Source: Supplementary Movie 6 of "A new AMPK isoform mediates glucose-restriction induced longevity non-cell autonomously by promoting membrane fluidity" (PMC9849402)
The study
The authors feed C. elegans either normal E. coli ("AL" diet) or ΔsucA mutant E. coli low in glucose ("GR" diet), and test how diet and the energy sensor AMPK (gene aak-2) affect lifespan, fat and cell membranes.

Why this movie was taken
It is one of a set of photobleaching (FRAP) recordings of gut membranes. The worm is an L2-L3 larva lacking aak-2 (ok524) and carrying a transgene for one isoform, aak-2a::gfp. Movies 5 and 6 cover this genotype; this one is probably the GR diet, judging by movie order, but the file does not say so. Green is membrane-attached GFP (GFP-CAAX) made in intestinal cells; the transgene is also GFP-tagged. Single confocal panel. A circle of 0.75 µm radius was bleached with a 488 nm laser for 5 s, then imaged every 2 s for 90 s according to the methods; this file has 35 frames and no clock or scale bar. The small "1" probably labels the bleached region.

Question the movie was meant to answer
After bleaching, does fluorescence return to the spot, and if so how fast and how fully?

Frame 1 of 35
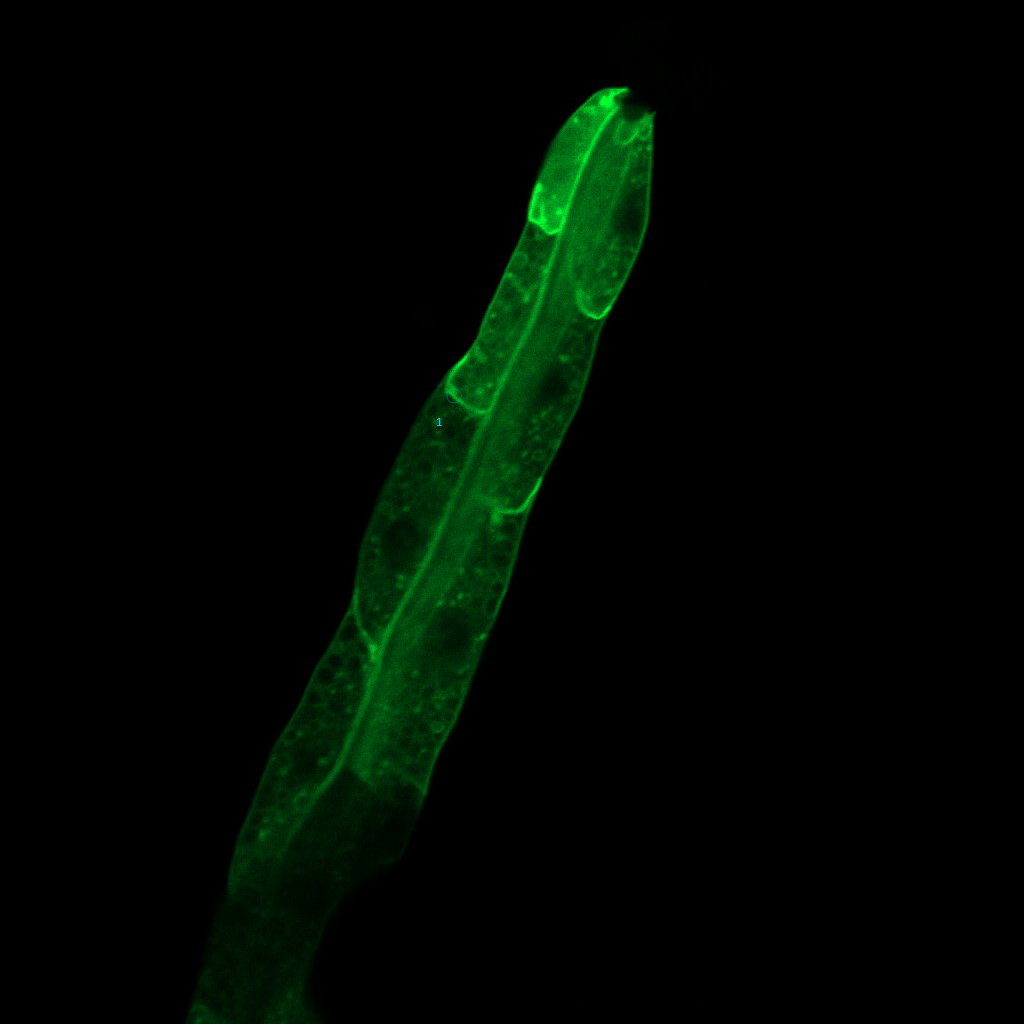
The C. elegans gut is a tube of only 20 large epithelial cells, arranged mostly in pairs around a lumen. Each has an apical membrane facing the lumen, lateral membranes against its neighbours and a basal membrane facing the body cavity. GFP-CAAX is held by a lipid anchor in the cytosolic leaflet, and here it outlines all three: the long apical border along the gut axis, the thin basal edges and the curved lateral boundaries between successive cells. Cells differ in brightness, probably through uneven expression, so the brighter cell likely supplies most of the signal at the targeted boundary. Dark oval areas are probably nuclei. Bright puncta and small rings inside cells could be endomembranes or autofluorescent gut granules, and AAK-2a::GFP may add to the cytoplasmic haze.

The bleach circle sits on one lateral membrane, near its basal corner. Bleaching destroys fluorophores, not membrane, so recovery would report unbleached anchored GFP moving in, chiefly by lateral diffusion, with possible exchange from cytosol or vesicles. Slow recovery would suggest a less fluid membrane, and incomplete recovery an immobile fraction or a depleted supply.

For now the membrane remains bright and continuous through the circle, so this is probably the pre-bleach baseline.

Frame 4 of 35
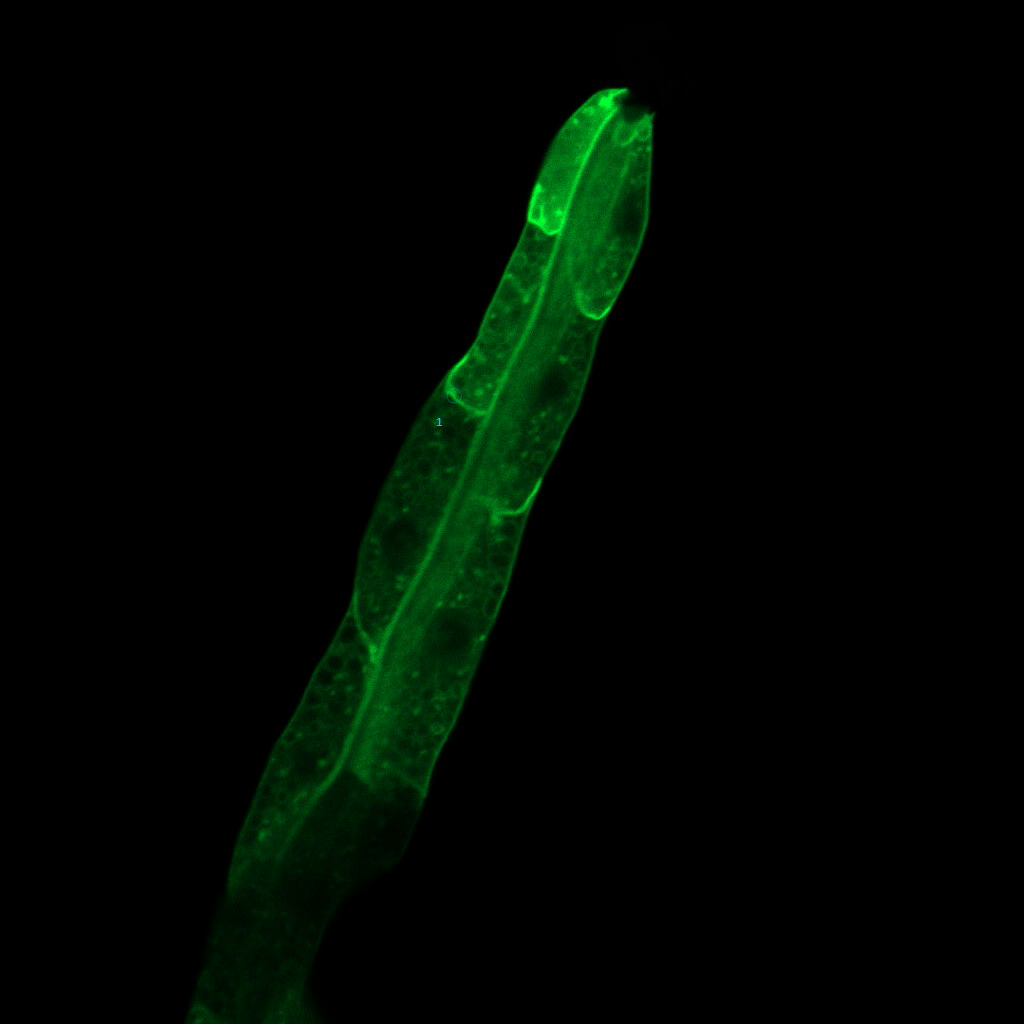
The lateral membrane is still in its steady state: GFP-CAAX stays bright and continuous through the circle, with no bleached gap and so no recovery to read yet. Lipid-anchored proteins keep diffusing within a membrane like this, but while every patch carries unbleached GFP, molecules leaving are matched by similar ones arriving, and this exchange is invisible. Only a bleach would expose it.

The stable signal along the apical, basal and lateral membranes also suggests that ordinary imaging is costing little fluorescence, which will matter when judging how fully the spot refills. The gut cells hold their shape and most puncta keep their places, so the tissue is nearly still, with only slight changes in the membrane's contour at the basal corner and in the faint spur near its apical end. These are small enough to be focus drift, though slight flexing of a folded cell contact is possible.

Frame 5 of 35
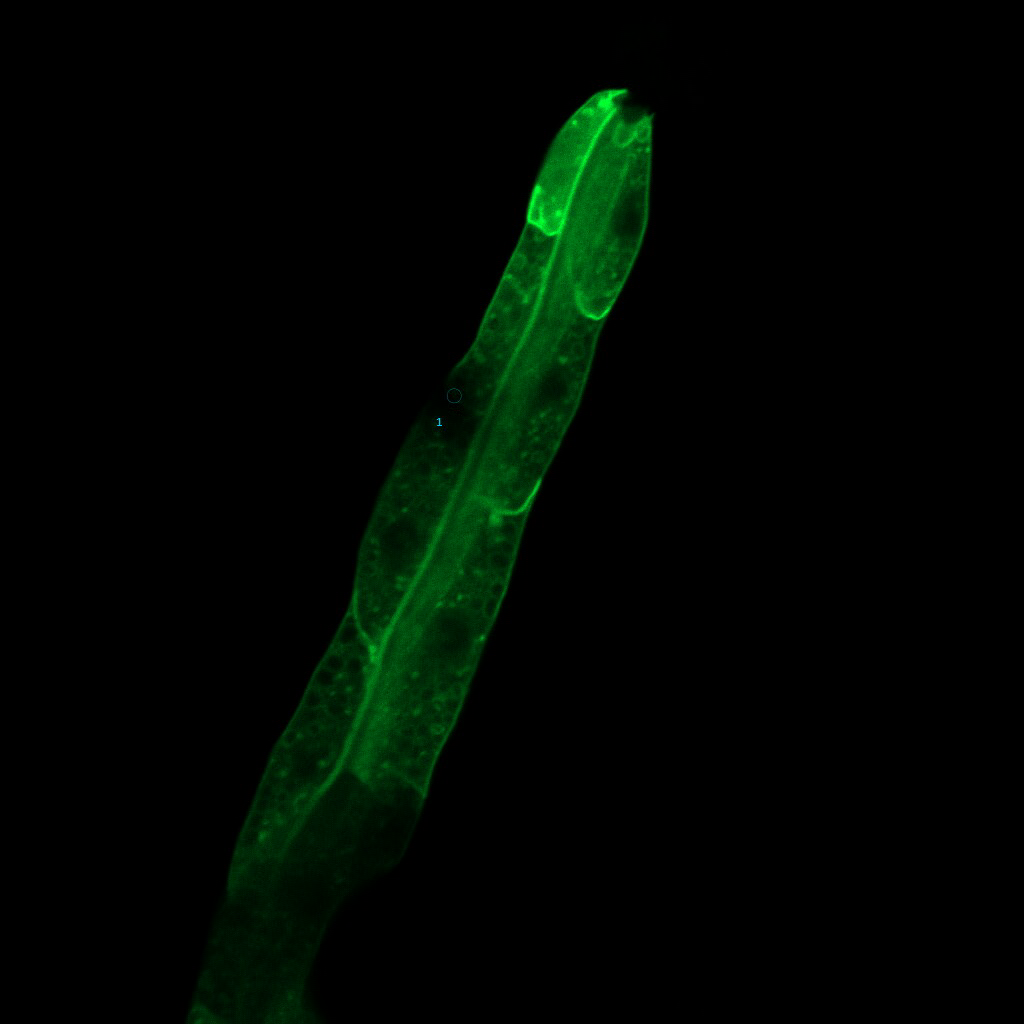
The bleach has now struck. GFP-CAAX fluorescence is gone from the circle and nearly gone along the whole lateral membrane, confirming frames 1 to 4 as the baseline. The membrane itself is probably intact, since the cells keep their outline and the apical border remains continuous.

The loss reaches several circle widths, dimming the adjoining basal membrane, the cytoplasm of both neighbouring cells and, more weakly, the nearby apical border. Two causes probably combine. During a 5 s bleach, mobile GFP can diffuse into the beam and be destroyed, draining the surrounding membrane. Laser light spreading beyond the circle would also bleach directly, and puncta that dim while staying in place favour this. Cells across the lumen keep their signal, so the loss is local.

Because the adjacent membrane is depleted too, replacement GFP must come from farther along the basal and apical membranes or from the cytosol. Recovery could therefore be slow or partial even in a fluid membrane.

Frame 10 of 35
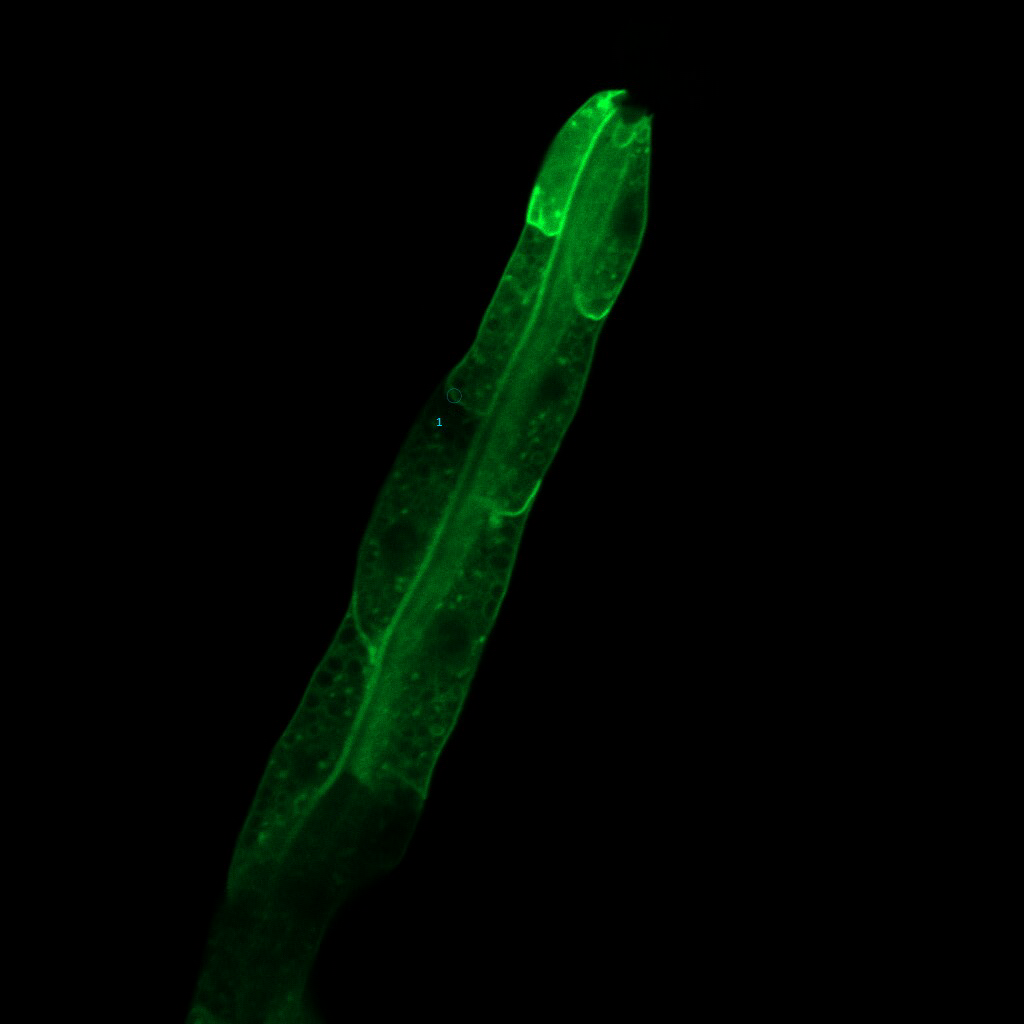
The brighter cell is resupplying its bleached lateral membrane with intact GFP-CAAX, so much of the marker is mobile. The return began in the first frame after the bleach. At the nominal 2 s per frame, about 10 s have passed and the circle has regained a little over a quarter of what it lost.

The whole bleached contact brightens together: the basal corner, the circle and the stretch toward the apical end rise at similar rates. The ends stand out mainly because the bleach left more signal there, so no inward-moving front is resolved. Lateral diffusion can fill such a broad trough this way, but so can GFP-CAAX landing from the cytosol.

This cell's cytoplasm recovers almost in step with the membrane, so a soluble pool, perhaps including AAK-2a::GFP, is also moving in. In cultured cells, another farnesylated GFP protein exchanges between membrane and cytosol (PMC7793866). The neighbour also begins to refill, regaining about a fifth of the loss at its basal edge, but it looks dark because it started with less marker. Anchored GFP cannot cross between the two apposed plasma membranes, so each cell must refill its own side.

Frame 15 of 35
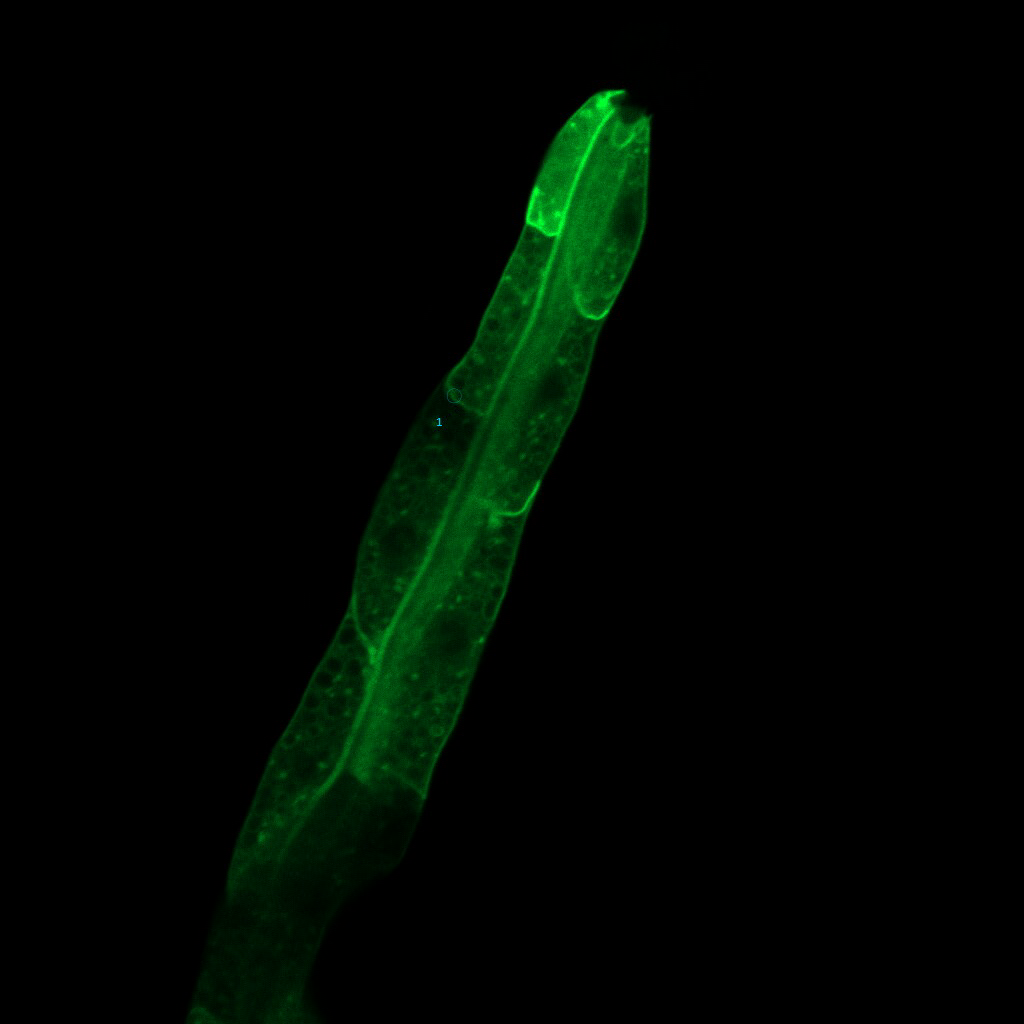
The brighter cell's lateral membrane is again traced unbroken by GFP-CAAX from basal corner to apical border. The circle fills gradually, with no sudden step: about 20 s after the bleach by the nominal timing, it has regained about two fifths of its loss, so recovery is substantial but incomplete.

The membrane now stands out from the cytoplasm beside it more strongly than at frame 10, so marker has returned to the membrane itself and the gain is more than cytosolic haze. The cytoplasm has also kept brightening, to about half its original level close to the circle. The two pools refill together, which fits lateral diffusion acting alongside cytosolic exchange; this view cannot apportion them, and vesicle delivery remains possible.

The neighbour is refilling too, though from a low start. Its basal edge has regained about a third of the loss, and its cytoplasm beside the boundary is brighter than at frame 10 while still clearly below baseline. Much of its internal signal is therefore mobile, although lipid droplets and other packed organelles may slow its spread.

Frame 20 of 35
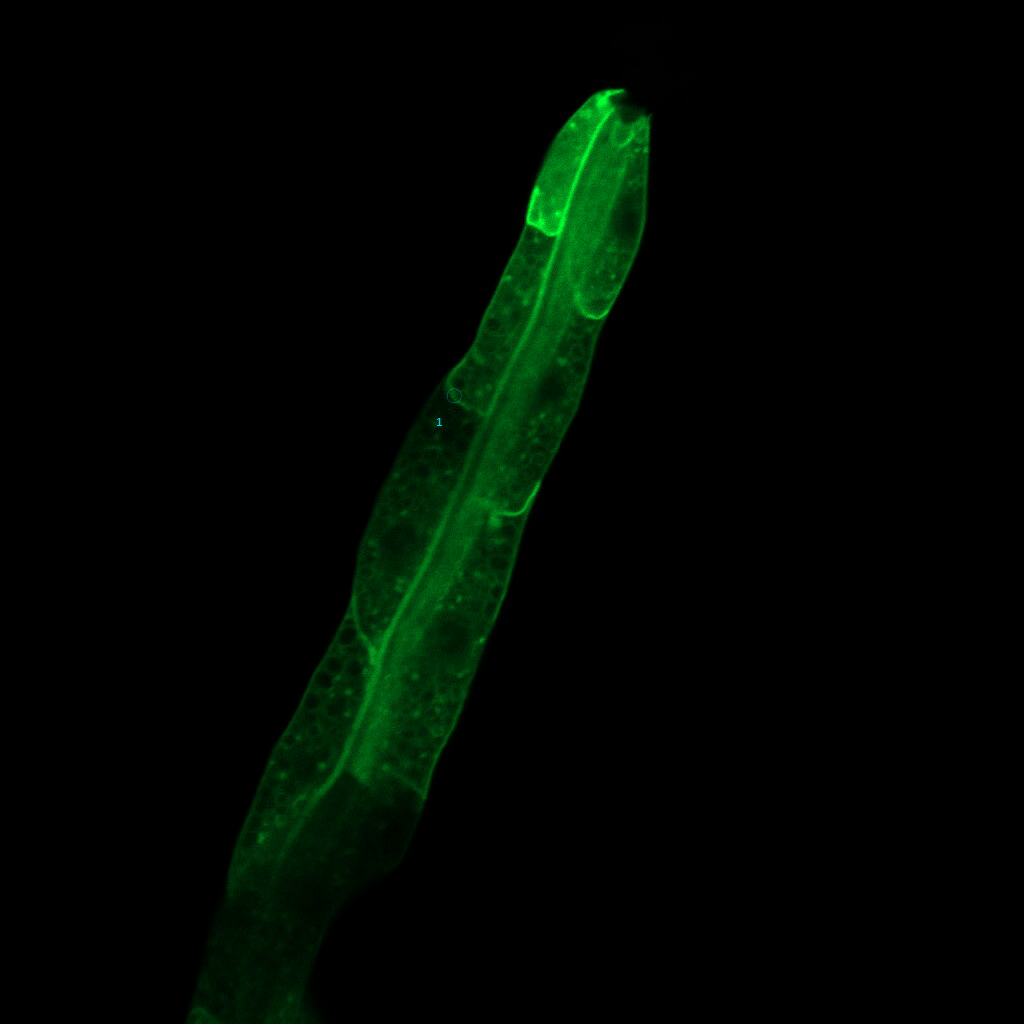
Refilling of the brighter cell's lateral membrane has entered a slow phase. About 30 s after the bleach by the nominal timing, GFP-CAAX in the circle is only slightly brighter than 10 s earlier, having regained nearly half of its loss. Most of the return came in the first 20 s. Slowing is expected of diffusion: as the membrane fills, the concentration difference driving net inflow shrinks, and further supply must come from more distant membrane or cytoplasm.

A persistent shortfall would not by itself show an immobile fraction. The wide bleach destroyed part of the cell's marker, and the boundary is two apposed membranes. The neighbour's side is also still filling: its basal edge and cytoplasm gain a little in this interval, so slow recovery there may add to the late rise at the boundary. Distant cells mostly hold their brightness, with small local changes in either direction, so general imaging loss is unlikely to explain the slowdown.

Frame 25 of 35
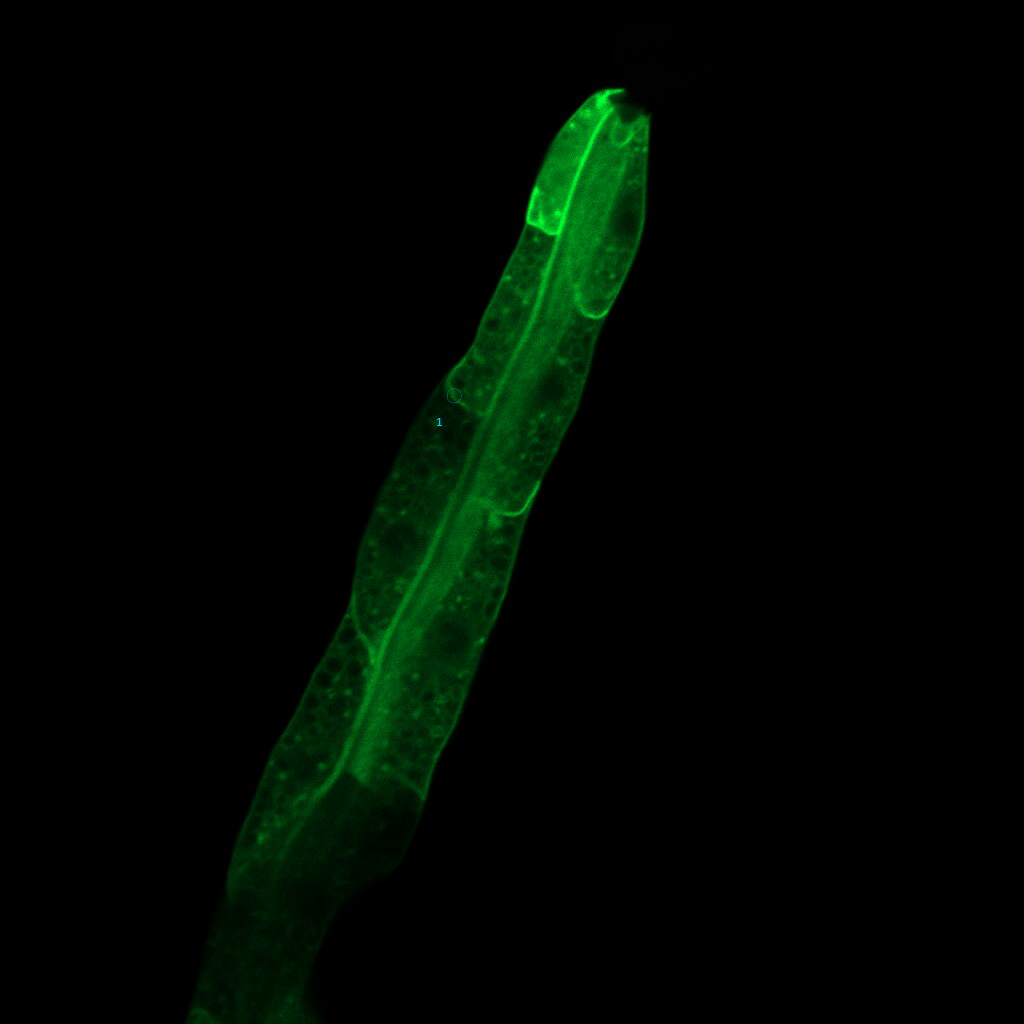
The brighter cell's lateral membrane has nearly levelled off. About 40 s after the bleach by the nominal timing, GFP-CAAX in the circle has gained only one or two percent of its loss since frame 20, close to frame-to-frame flicker.

The basal membrane just beyond the corner looks brighter than the circle, but it was brighter before the bleach too. Set against its own starting level, every stretch from basal corner to apical end now stands near half. The trough has therefore largely flattened, and the nearby basal membrane is no better stocked than the circle. This points to a shared depletion of the cell's marker, spread by diffusion and exchange, as a large part of the shortfall. A slowly exchanging bleached fraction spread along the contact would look similar and is not excluded.

Both cells' cytoplasm beside the boundary continues to brighten slowly, the neighbour's still lagging. Some distant contacts have faded slightly while the cytoplasm of other cells has brightened, so a small focus drift limits how finely the plateau can be read.

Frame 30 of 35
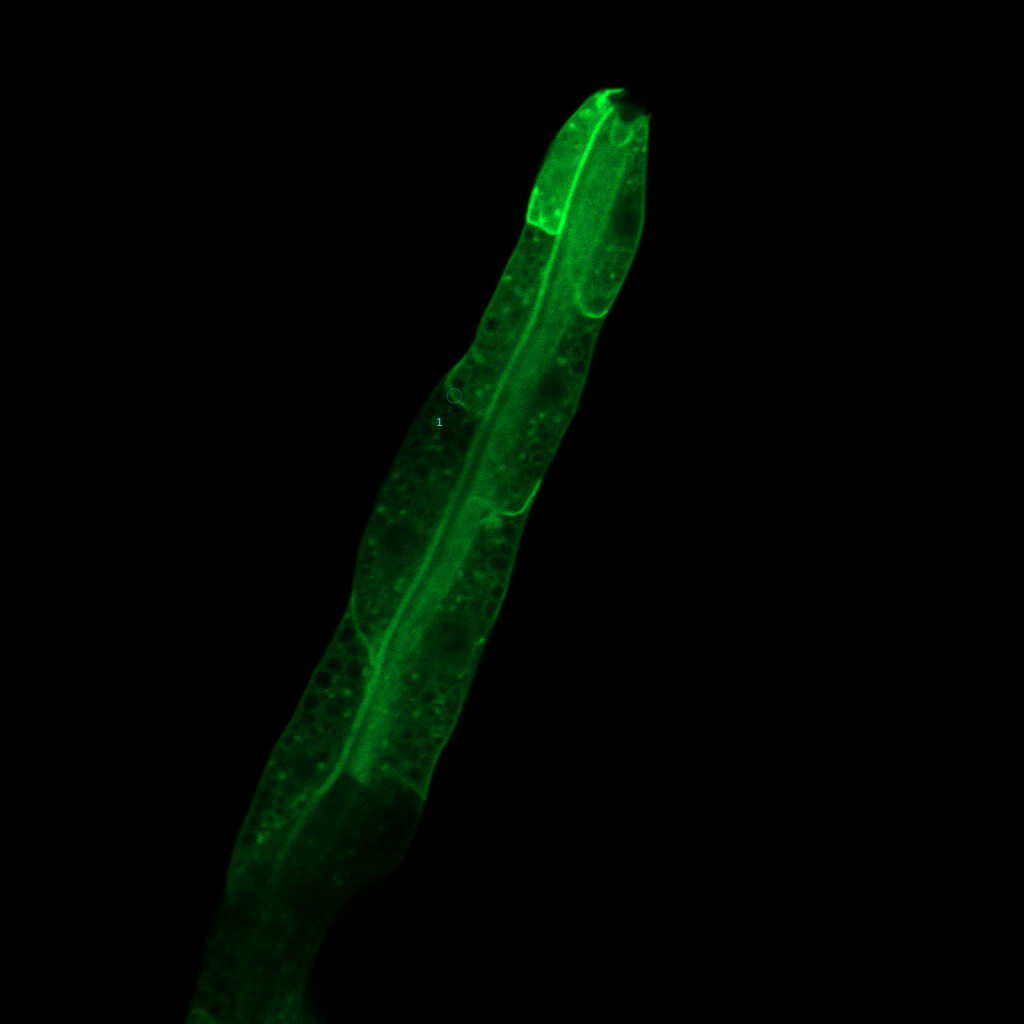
The brighter cell's lateral membrane stays on its plateau. About 50 s after the bleach by the nominal timing, GFP-CAAX in the circle has gained nothing beyond flicker and stands at about half its original level. Unbleached and bleached molecules probably still trade places along this membrane, but with little net inflow that exchange is invisible again, as it was before the bleach. New synthesis is unlikely to close the gap on this timescale, because GFP typically needs many minutes to fold and mature, so refilling must draw on marker the cell already had.

The stretch near the apical end stands out less than at frame 25, but its own signal has barely changed while the cytoplasm beside it has brightened, so lost marker is not indicated. The neighbour continues to refill slowly: its basal edge and adjacent cytoplasm have also reached about half of baseline or slightly more. Its side still looks dim mainly because it held less marker from the start, so it accounts for the shortfall no more than the brighter cell's side does.

